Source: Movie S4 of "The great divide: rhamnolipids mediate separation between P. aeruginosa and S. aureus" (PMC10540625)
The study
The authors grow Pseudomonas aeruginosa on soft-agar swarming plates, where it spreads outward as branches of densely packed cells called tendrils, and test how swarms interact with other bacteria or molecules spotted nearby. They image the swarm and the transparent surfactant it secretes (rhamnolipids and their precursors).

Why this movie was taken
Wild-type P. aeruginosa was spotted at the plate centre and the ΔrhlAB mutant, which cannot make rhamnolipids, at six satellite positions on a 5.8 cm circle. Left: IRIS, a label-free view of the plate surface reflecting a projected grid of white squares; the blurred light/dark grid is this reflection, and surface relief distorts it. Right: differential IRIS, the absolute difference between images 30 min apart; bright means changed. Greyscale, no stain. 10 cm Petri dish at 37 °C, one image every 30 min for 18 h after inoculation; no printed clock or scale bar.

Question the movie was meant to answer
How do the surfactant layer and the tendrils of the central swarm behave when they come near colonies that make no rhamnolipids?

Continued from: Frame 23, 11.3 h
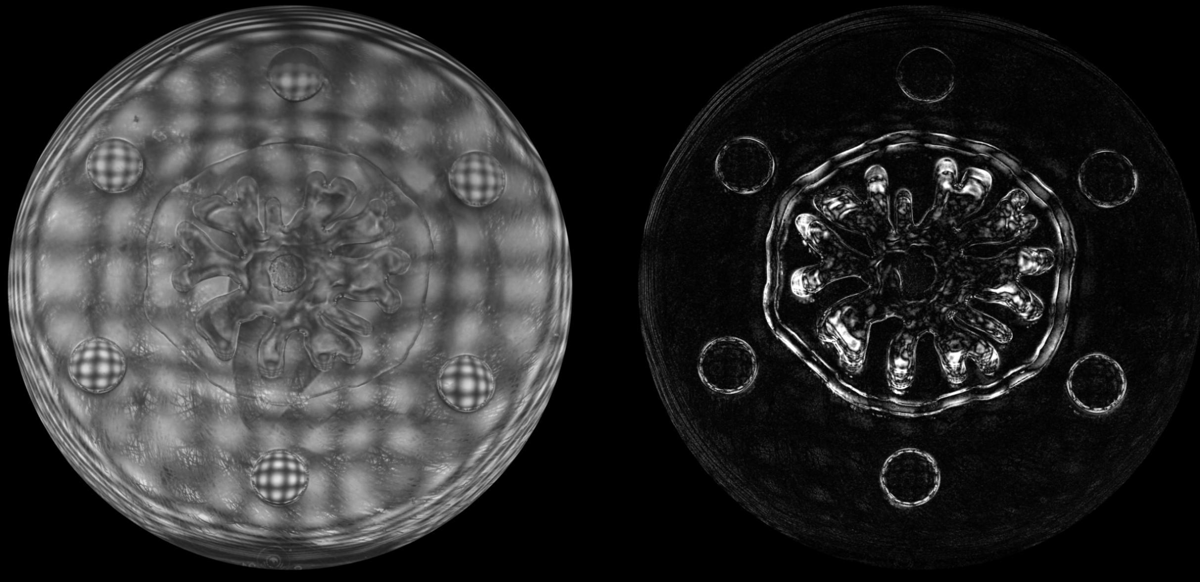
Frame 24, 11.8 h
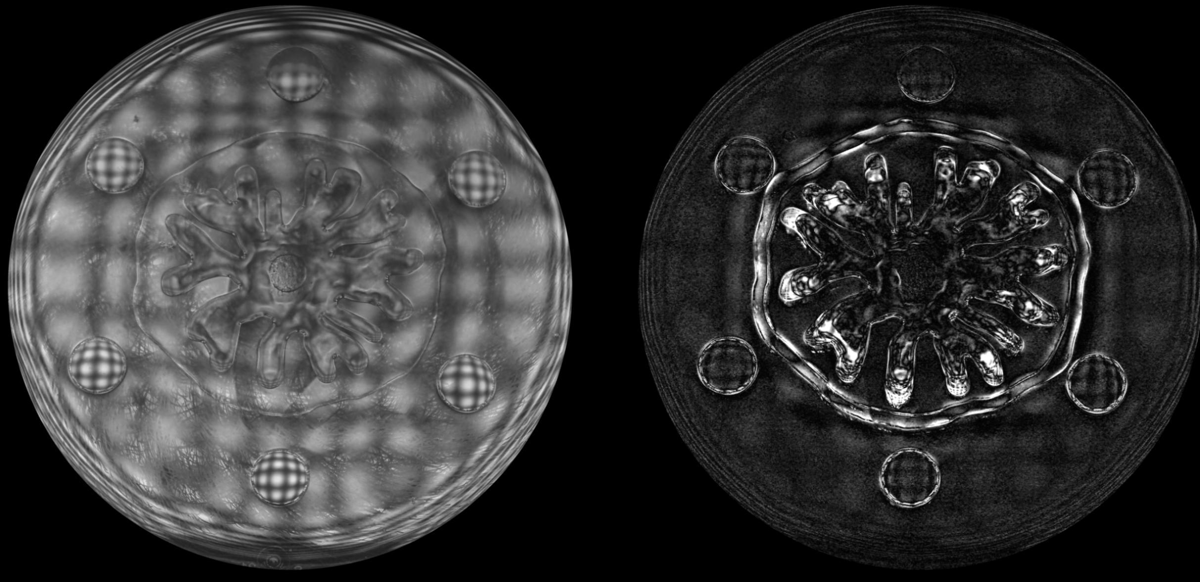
The wild-type surfactant film is closing on its ΔrhlAB neighbours but has not yet touched them. About 2.5 mm of bare agar separates its front from the upper-left colony and roughly 3.5–4.5 mm separates it from the others. The film still advanced roughly 1–2 mm all round and shows no clear dent or stall, so these mutants produce no obvious long-range repulsion. The corner facing the upper-left mutant already existed, so it is poor evidence of attraction. In the half hour that the difference view covers from here, the front runs up to the upper-left rim and closes most of the gap to the two right-hand colonies. The mutant domes keep their outlines, so I cannot yet tell whether the film will wet, lift or flow around them.

The tendrils trail by several millimetres and keep growing outward at about the film's pace. The upper-left tendril has split into two tips, while the late top bud gained less than its neighbours, supporting shielding. No tip visibly turns. The faint plate-wide signal, including inside the mutants, is another brightness shift.

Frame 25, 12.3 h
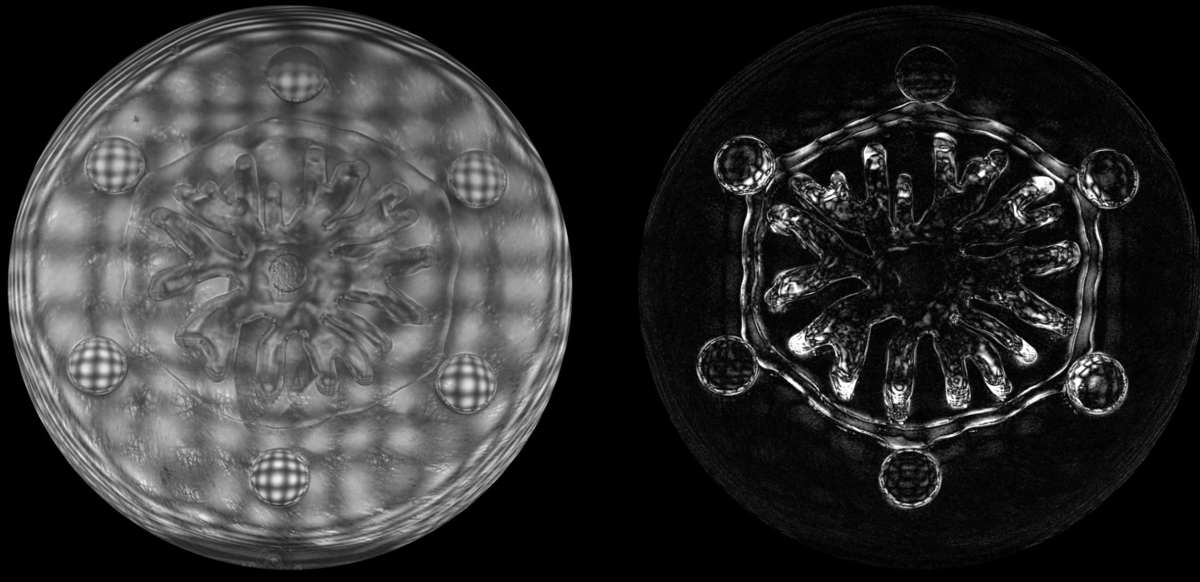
The wild-type surfactant film has just reached its first ΔrhlAB neighbours and is being drawn toward them. In the last half hour the front gained nearly 3 mm facing both right-hand colonies and about 2–2.5 mm facing the upper-left and top ones, but only 1–1.6 mm between satellites. It now meets the upper-left rim and touches or nearly touches both right-hand ones; about 2–3 mm still separates it from the lower-left, top and bottom colonies. This revises my 11.8 h reading of no evidence for attraction, because the speeding up opened before contact. Water or secreted products around the mutants may make the agar easier to wet, or surface-tension gradients may pull film toward their surfactant-free fluid.

In the half hour that the difference view covers from here, the film also draws out points to the top and bottom colonies, so the front becomes nearly a hexagon with its corners at the mutants. The upper-left and right-hand domes, reached first, change across their surface, whereas the top and bottom ones stay quieter inside. Rhamnolipids/HAAs are probably lowering their surface tension and slightly reshaping them, although their outlines hold.

Tendrils lengthen by roughly 1.5–2.5 mm behind the film, without clearly turning.

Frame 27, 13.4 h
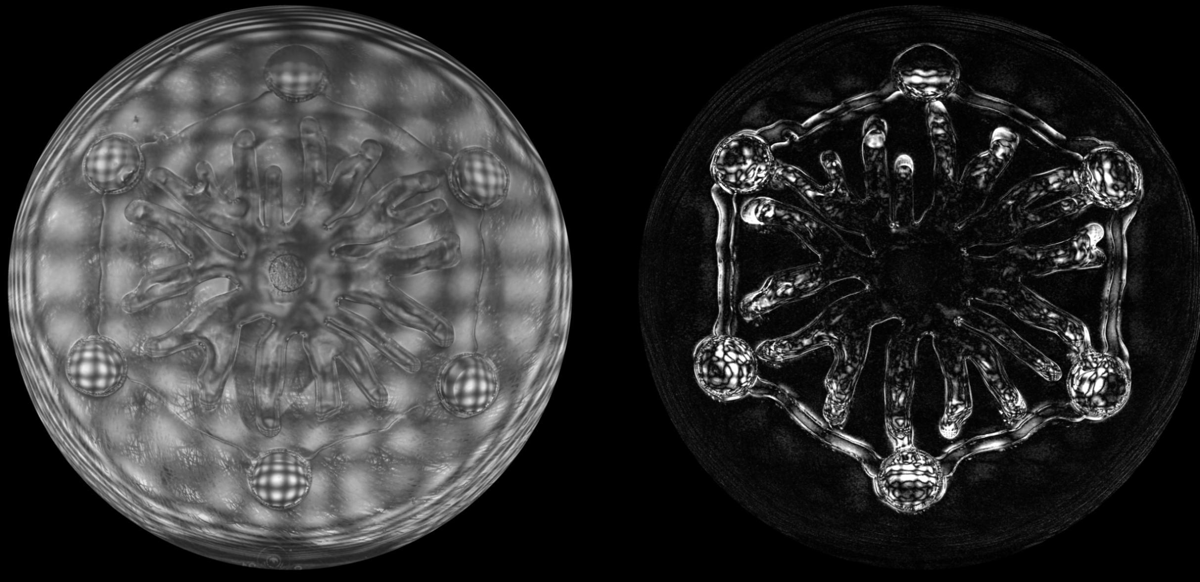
The wild-type tendrils are now arriving at the ΔrhlAB colonies, behind a film that already links all six. Tips lie at or within about half a millimetre of the upper-left and both right-hand rims, and within about 2 mm of the top, bottom and lower-left ones. The bottom tendril lengthened by about 4–5 mm in the last hour, and the difference view, covering the half hour that follows, carries its tip to the bottom mutant. The mutants therefore do not hold tendrils off. The lower-left tip bends toward its satellite, a hint of attraction, but several paths were already aimed there, so simple arrival is possible.

The film touched first, reaching every rim by 12.9 h. Once it wetted the top, bottom and lower-left colonies, their quiet interiors began changing strongly, supporting surfactant reshaping of the domes. Their outlines and miniature grids persist, so the domes have not collapsed; whether cells mix cannot be seen.

Between satellites the film still gained roughly 1.5–2 mm per half hour, drawing the front into near-straight sides held at the mutants, with edges curling around some rims. Wetting by the mutants' fluid probably explains this better than attraction by a secreted signal. Shielding persists: the late top tendril stays short.

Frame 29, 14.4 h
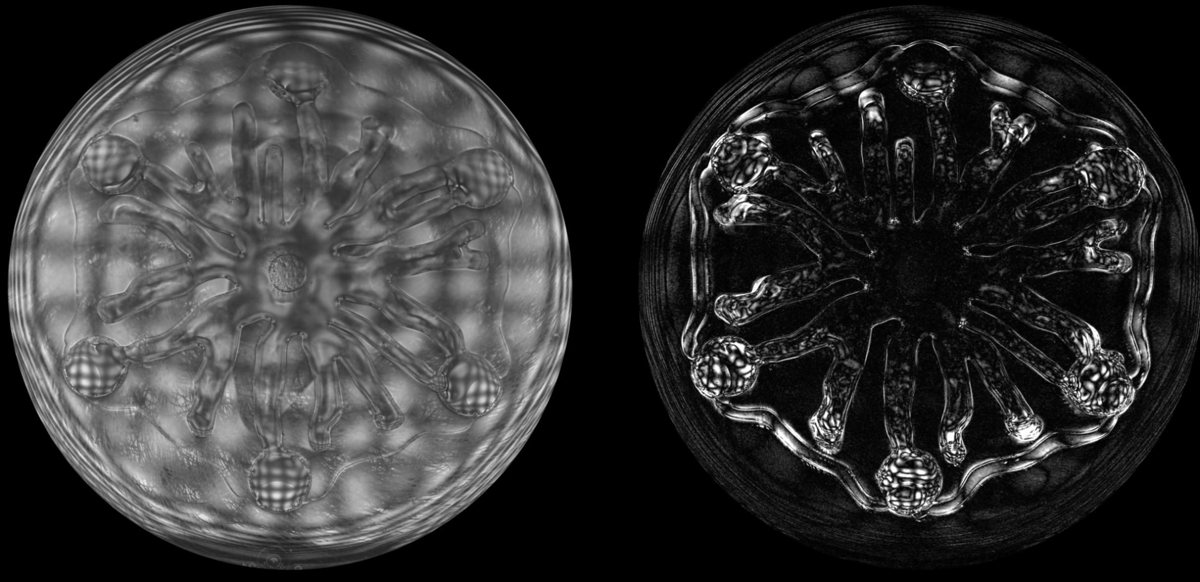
The wild-type tendrils have now joined all six ΔrhlAB colonies. The top and bottom tendrils run into their satellites without a visible gap, the three other side junctions have fused, and a second, narrow tendril has met the lower-right mutant. That mutant develops a lumpy, speckled rim, most clearly where the tendrils arrive, and the reflected grid of several domes is distorted at the junction. Fluid and cells are probably being exchanged there. In another study, surfactant-containing medium from a different species let a rhamnolipid-deficient mutant spread but not form tendrils (PMC10802355); here no separate outgrowth has emerged and strain mixing cannot be seen.

The surfactant film keeps spreading past the satellites. Between them it gained about 2 mm per half hour, while at each dome it stays attached to the rim and creeps around the flanks, arching around the top colony. The hexagon is rounding because the stretches between satellites catch up while the film works around the steep domes; the corners at the mutants still lead or keep level. The mutants thus first drew the film in and then kept it attached as it went round them.

Tendrils in the gaps still lengthen by about 3–5 mm per hour; the upper-right one has split, and the late top one stays shielded.

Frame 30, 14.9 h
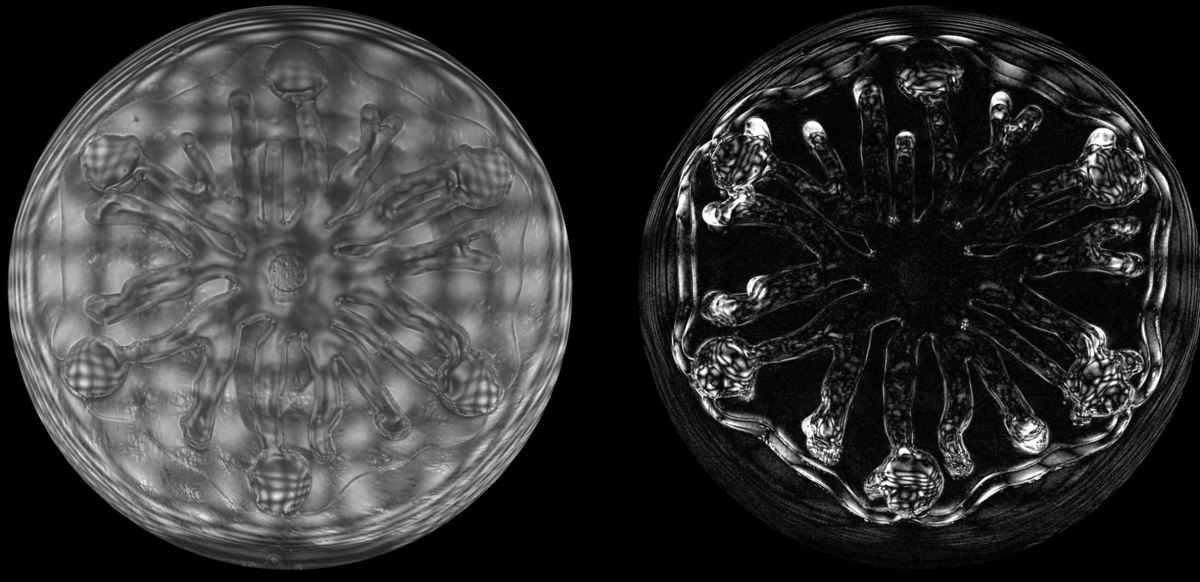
Bumps are starting to grow at the rims of several ΔrhlAB colonies, soon after the wild-type tendrils joined them. At 14.9 h they are small: one on the upper-right colony beside its tendril junction, a swelling on the upper-left one, knobs on the lower-right one and a slight shoulder on the bottom one. In the half hour that the difference view covers, the upper-right bump becomes a blunt, smooth lobe nearly 3 mm long, and those at the upper-left and bottom colonies also push out. The domes reflect a more distorted grid, so their fluid surface is being reshaped.

Mutant cells, probably still flagellated, may be advancing now that neighbours supply rhamnolipids/HAAs. Inflowing wild-type cells and fluid could equally pass around or through the dome, and the upper-right bump starts right where the tendril's edge meets the rim; strain identity is invisible. The lobes leave the flanks, onto film-covered agar between tendrils. Since film touched these domes about two to two and a half hours earlier, film contact alone was apparently not immediately sufficient.

Free tendrils still lengthen by roughly 1–2 mm, and the film gains about 2 mm between satellites, approaching the dish wall.

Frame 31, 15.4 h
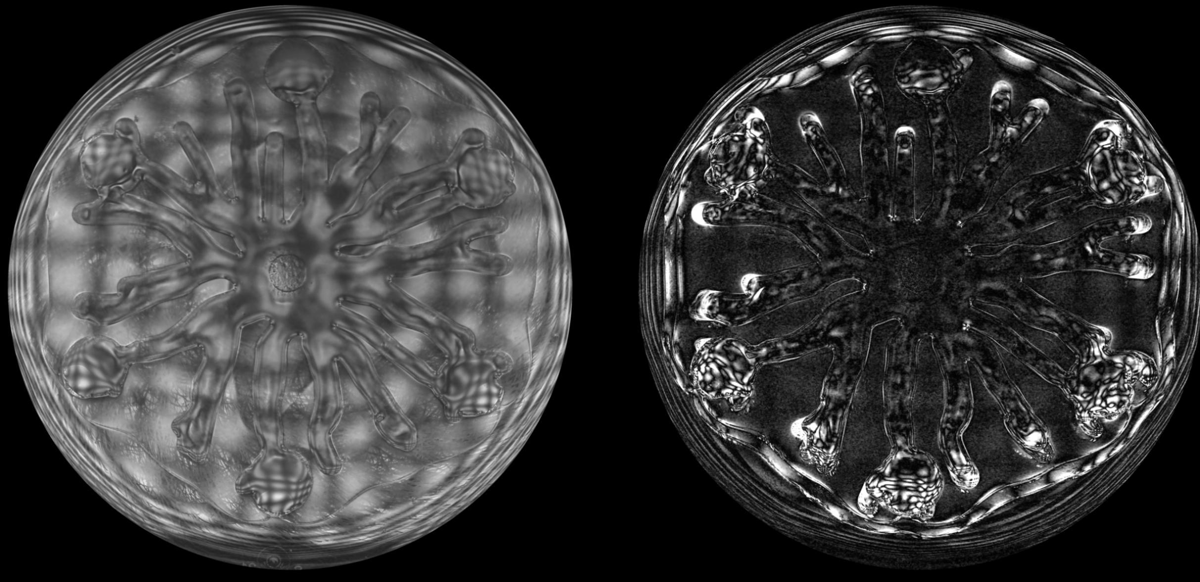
Outgrowths at the ΔrhlAB colonies are spreading to more of them, and some look like continuations of the wild-type tendrils. Five satellites now have a lobe or ragged bump at the rim; the top one gains its knob only in the half hour that the difference view covers from here. At the upper-right colony the arriving tendril's edge runs unbroken along the dome's flank into the lobe, and a dark crease separates this collar from the dome, so tendril fluid and cells are probably sweeping around the mutant. The bottom mutant's flank lobe, about 2 mm long, advances at a pace similar to the free tendrils. Rescue of mutant cells by shared rhamnolipids/HAAs remains possible, but at the upper right wild-type material passing around the dome now looks simpler.

Miniature grids persist in several domes, so they have not collapsed.

Free tendrils still gain about 1.5–2 mm, and one at the lower left enlarges a side branch. The surfactant film has nearly reached the dish wall at the sides. The faint plate-wide signal is another brightness shift.

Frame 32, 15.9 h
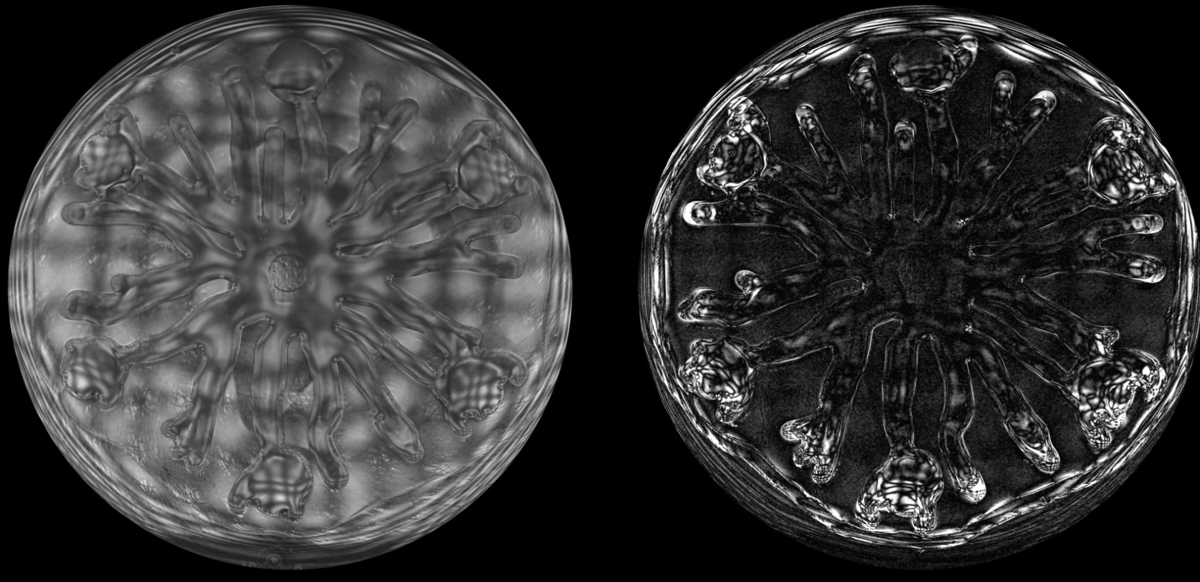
The lobes at the ΔrhlAB colonies have become a general, sustained response: all six satellites now carry at least one, and several are short, tendril-like outgrowths. The lower-left mutant's ragged flank bump is now a short finger, the top mutant has a knob continuous with the flank, and the bottom mutant carries two lobes pointing away from the centre. At the upper-right colony the tendril's edge still runs around the dome and into the lobe, which now bends round its outer side. That continuity suggests wild-type cells and fluid are flowing around the domes, although mutant cells rescued by shared rhamnolipids/HAAs may be carried along or advance with them. Lobe shape cannot reveal strain: a free tip at the lower left, meeting no mutant, has broken into similar knobs.

Most free tendrils still gain roughly 1–2 mm, so the swarm is not yet visibly short of cells, fluid or nutrients; the shielded top tendril gains about 1 mm.

The surfactant film has run out of open agar along most of its front: the broad advancing band has narrowed to thin lines along the dish wall. Tendrils approaching the wall have not stopped.

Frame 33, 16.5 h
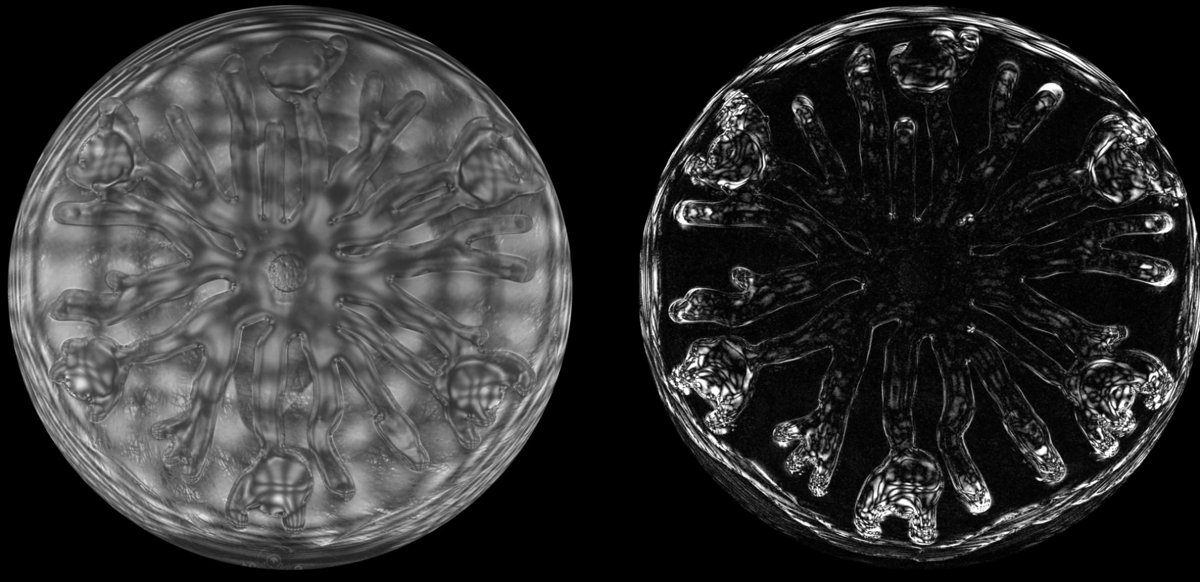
The wild-type surfactant film has essentially finished its expansion: the last arcs of its front are merging with the dish wall and the open agar between tendrils no longer changes. The change remaining along the wall is probably fluid settling into the wetted edge.

Swarming continues without a visible moving film front. Free tendrils still gain about 1–1.5 mm over agar already covered, a little slower than in earlier intervals. Cell and fluid supply from behind therefore still drives the tips, though the wall, nutrients or drying may be starting to limit them. The lower-left tendril's knobs have resolved into separate fingers, another case of tip splitting.

Outgrowths at the ΔrhlAB colonies advance at about the same pace. The bottom mutant's two lobes lengthen side by side, leaving quiet agar between them, and the lower-right mutant's outer lobe curls along the wall. At the upper-right colony the incoming tendril now forms a continuous collar around the dome that feeds its lobe, and at the bottom the outer edge of one lobe runs back into the tendril. Wild-type material probably makes up at least part of these outgrowths; mutant cells swarming on shared rhamnolipids/HAAs would look the same. Several domes still reflect grids, now smaller and more warped, so fluid may be draining into the lobes gradually.

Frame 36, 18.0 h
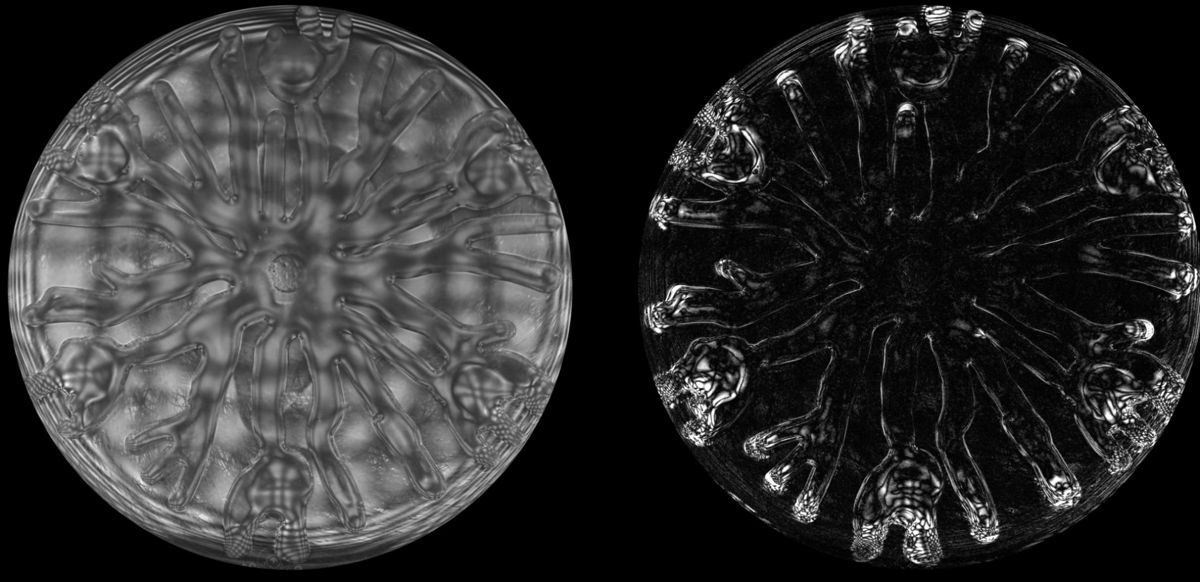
The swarm is now limited mainly by the dish wall. The right-hand tendrils and the foremost left one reach or nearly reach it, while tips with open agar ahead still gain roughly 1–1.5 mm per half hour. This makes general nutrient shortage or drying less likely as the main brake. The surfactant front's last signal along the wall has faded, so tendrils advance over an already wetted surface. The late top tendril still lags.

The outgrowths at the ΔrhlAB colonies have also run to the wall, as paired lobes at the bottom mutant and several at the side ones. Several domes now sit inside a collar continuous with the tendril that reached them, most clearly at the upper right. The top and upper-right domes change less inside, perhaps because fluid exchange is settling, yet grids persist, so they have not flattened.

Overall, the mutants showed no lasting repulsion: film bulged toward them, wrapped around and passed; tendrils joined them, and lobes followed. The collars suggest wild-type material flowed around the domes and into the lobes; rescue of mutant cells by shared rhamnolipids/HAAs may add to this, and only strain-specific labels could tell how much.

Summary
Wild-type *P. aeruginosa* spreads in two layers: a film, probably rhamnolipids/HAAs, that wets the agar, and slower cell-rich tendrils that follow over it. For about 4 h all seven colonies changed within their outlines, their rims thickening inward. By 4.6 h only the wild type had spread, as a rough disc. A film front separated from it between 7.2 and 7.7 h, plausibly once quorum sensing had raised rhlAB expression, and then advanced about 1.4–2 mm per half hour. Blunt lobes had become about nine tendrils by 9.8 h, then multiplied by tip splitting.

Meanwhile the ΔrhlAB colonies swelled into confined, smooth domes, probably growing and drawing water but lacking surfactant to spread it. The film met the first of them around 12.3 h and all six by 12.9 h. Tendrils reached most by 13.9 h and had joined all six by 14.4 h. From 14.9 h bumps grew at the mutants, and all six carried lobes by 15.9 h, some visibly continuous with the arriving tendril. The film reached the wall by about 16.5 h; tendrils and lobes kept advancing to 18.0 h, with the wall the main visible limit.

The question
Neither layer was visibly repelled by colonies making no rhamnolipids. The film approached without a dent (11.3–11.8 h), sped up toward several mutants just before contact (by 12.3 h), formed points at others on contact (12.9 h), then stayed attached to their rims, wrapped around them and passed (13.4–15.4 h). Tendrils continued up to the mutants and merged with them (13.4–14.4 h), after which lobes grew outward (14.9–18.0 h).

The movie answers clearly on lack of repulsion. A companion movie shows what repulsion looks like: tobramycin-treated *P. aeruginosa* satellites dented the film front, and tendrils were diverted. The movie answers only partly on attraction, because many tendrils were already aimed at satellites, and not at all on cell mixing. The companion satellites differ in more than rhamnolipids, so the comparison does not prove that missing rhamnolipids explain the absence of repulsion.

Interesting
1. Lobes appeared at the mutants about 2.5–3 h after the film's first contact, but within about an hour or two of tendrils joining. At the upper-right colony the tendril's edge runs around the dome into the lobe, so wild-type cells and fluid probably flow around it; mutants may also move on shared surfactant. The timing is fairly secure; the strain is unknown. Label the strains differently, and add purified rhamnolipids or a non-motile ΔrhlAB satellite.

2. In the half hour to 12.3 h the film gained nearly 3 mm toward the right-hand mutants but only 1–1.6 mm between satellites. Water or products around the domes may ease wetting, or surface-tension gradients may pull film in. I am fairly sure of the speeding up, less of the mechanism. Replace satellites with water drops, sterile medium or killed cells.

3. The late top tendril stayed short between longer neighbours through 18.0 h, though its tip kept advancing. Neighbours may flatten the surfactant gradient or divert cells and fluid. I am confident of the lag and only suspect shielding, since late birth also contributes. Remove one neighbour early, and track labelled cells and surfactant.

